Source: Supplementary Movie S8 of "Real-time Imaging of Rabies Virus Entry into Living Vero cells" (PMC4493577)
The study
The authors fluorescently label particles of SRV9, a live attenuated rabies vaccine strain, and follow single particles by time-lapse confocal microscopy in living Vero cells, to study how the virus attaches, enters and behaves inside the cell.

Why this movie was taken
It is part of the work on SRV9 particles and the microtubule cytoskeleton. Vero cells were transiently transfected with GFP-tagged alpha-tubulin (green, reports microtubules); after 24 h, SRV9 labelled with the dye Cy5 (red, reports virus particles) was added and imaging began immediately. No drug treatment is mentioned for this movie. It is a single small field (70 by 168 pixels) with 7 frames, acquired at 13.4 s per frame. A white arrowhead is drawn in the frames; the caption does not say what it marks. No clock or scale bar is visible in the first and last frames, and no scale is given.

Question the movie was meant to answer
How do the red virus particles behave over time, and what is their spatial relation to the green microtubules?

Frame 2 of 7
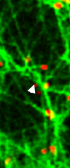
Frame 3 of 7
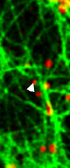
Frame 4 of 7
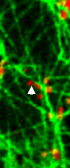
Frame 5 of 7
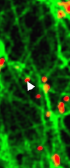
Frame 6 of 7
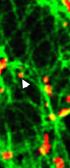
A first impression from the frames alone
The marked virus runs parallel to an oblique filament at an offset similar to the shared virus-channel shift, so it may have been on that track. Seen: in frame 4 a thin oblique filament runs from the tubulin patch toward the junction and ends just above the marked particle. From frame 4 to 6 the particle moves along nearly the same slope, slightly below that line. Into frame 4 most virus signals shift together while the tubulin stays put, by an amount (judged by eye) close to the particle-filament gap. Inference: part of the apparently off-track path may be sequential-channel misregistration, with the vesicle really riding this filament. The notes treat the shared shift and the parallel path separately, but together they could change the answer for the one marked particle. The later bend in frame 7 is not explained this way.

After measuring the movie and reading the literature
Virus channel jumps; the virus's track stays unproven
In one of six time steps, six of ten virus spots jump together by about four pixels while the microtubules stay still; removing that jump brings the one arrowed virus nearer to a thin filament but not onto it, so this clip cannot show which track, if any, it rode.

A virus carried by motors should lie on a microtubule. In this clip the one arrowed rabies vaccine particle travels beside a thin filament, and the first reader asked whether the gap is only an alignment error. The test proposed for this was run, and it does not put the particle on the filament.

What is seen. In frame 4 a filament slopes at 35 degrees from the tubulin patch to the junction. The particle lies 4.5, 3.2 and 3.2 px below that line in frames 4 to 6, on a path of about 41 degrees over two steps. In 1 of 6 time steps (3 to 4), 6 of 10 virus spots shift together by about 4 px down and 1.4 px right, beyond all 60 scrambled controls. The estimate survives removal of any spot and agrees between upper and lower field. Tubulin moves under 1 px. Other steps carry jitter up to about 2 px.

What is inferred. The channels are probably out of register by a varying amount; whether through exposure delay, a jolt or processing is untested, and the Methods passage does not say how channels were acquired. S6 and S7 show no such jump (0 of 93 usable steps above 1 px), with injected jumps recovered in S6.

Does correction help? Partly. The jump is 4.4 px long but closes only 2.6 px of the frame-4 gap. Using all other spots, the gap falls to 1.9, 0.9 and 1.7 px. Using the reader's near-stationary references it is 2.1, 1.8 and 2.0, and relative to tubulin motion 2.8, 2.4 and 3.1, no better than uncorrected in frame 6. Localisation error is 0.5 to 0.7 px. Measured to the nearest ridge in each frame, correction improves frames 4 and 5 but worsens 6 and 7. Random-direction corrections do as well 7.5% of the time, and the constant offset could not be recovered. The mesh is dense: half of random points lie within 2 px of a ridge.

Identity is also uncertain. With the jump removed, the unarrowed elongated body in frame 4 is nearer to the earlier marked particle than the arrowed one (2.5 against 6.4 px).

The paper cites the movie for movement along microtubules, with no offset or distance in what I read; figures 3 to 8 do not show this field. Channel shift in live two-colour imaging is a known problem with a published remedy (PMC3984138). For this one particle, "on this track" and "off track" cannot be told apart from the overlay; the specific filament is at most one of several possibilities.

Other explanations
1. On a different or unresolved filament, about 40%. For: dense mesh, median random distance 2 px; in frame 6 the uncorrected particle is already 0.6-0.8 px from another ridge. Against: that closeness is common by chance (14-17% of local points) and absent in frames 3-5 uncorrected.
2. On no microtubule (diffusion, other cytoskeleton, other depth), about 35%. For: residual gaps of roughly 1-3 px in frames 4-6 and over 4 px from the line in frame 7 after correction. Against: gaps are comparable to the channel error.
3. Identity error at frames 3-4, about 40%, compatible with the above. Frame 4 has two bodies where frame 3 had one. With the jump removed the unarrowed elongated body is nearer to the frame-3 particle (2.5 against 6.4 px); without removal the arrowed one is (4.5 against 6.1). The arrowed body could also be a faster mover; 13.4 s sampling cannot decide.
4. Shared jump is real cell or cytoplasm movement, about 10%. Against: microtubules in the same field do not move. For: 4 of 10 spots did not match the jump, as individual vesicle movement would give, though detection loss would do so too.
5. Jolt, exposure delay, or per-channel processing: versions of the leading explanation that this file cannot separate.

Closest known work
Nearest: PMC3984138 (opened, passages). It says two-channel live imaging of moving vesicles suffers from non-simultaneous exposure and channel shift, that misalignment causes a significant drop in the performance of traditional measures, and corrects this by point-pattern matching. Same problem, same kind of remedy; it matches puncta to puncta, not virus to filament. What is left as new: only that Movie S8 of this paper contains such a jump.
PMC4493577 (source, opened): claims movement along microtubules; no offset analysis.
PMC6362069 (opened, passages): quantum-dot PEDV on EGFP-labelled microtubules in Vero cells, 4 s frames; same assay, another virus; passages read do not discuss channel offset.
PMC5923460 (review, opened, passages): nothing specific in the passages read.
PMC6070286 (not opened, abstract opening only): retrograde axonal transport of single rabies particles.

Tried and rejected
- Absolute offset by red-green cross-correlation: weak peaks (at most 0.17), often at or near the search edge.
- Absolute offset from ridge and green scores of all other spots: best fit at the search edge; no gain from correction.
- Subtracting only each frame's own step: 1.85, 3.46, 4.07 px; helps frame 4 only.
- Reader's three references: steps agree with the all-spot estimate (3.95,1.55; -2.3,-1.9; 0.3,1.7; 1.3,-1.6), but do not put the particle on the filament.
- Whole-field drift: rejected, tubulin static.
- Constant fault of the microscope: not seen in S6 or S7.
- First phase-correlation script failed, redone in a check.

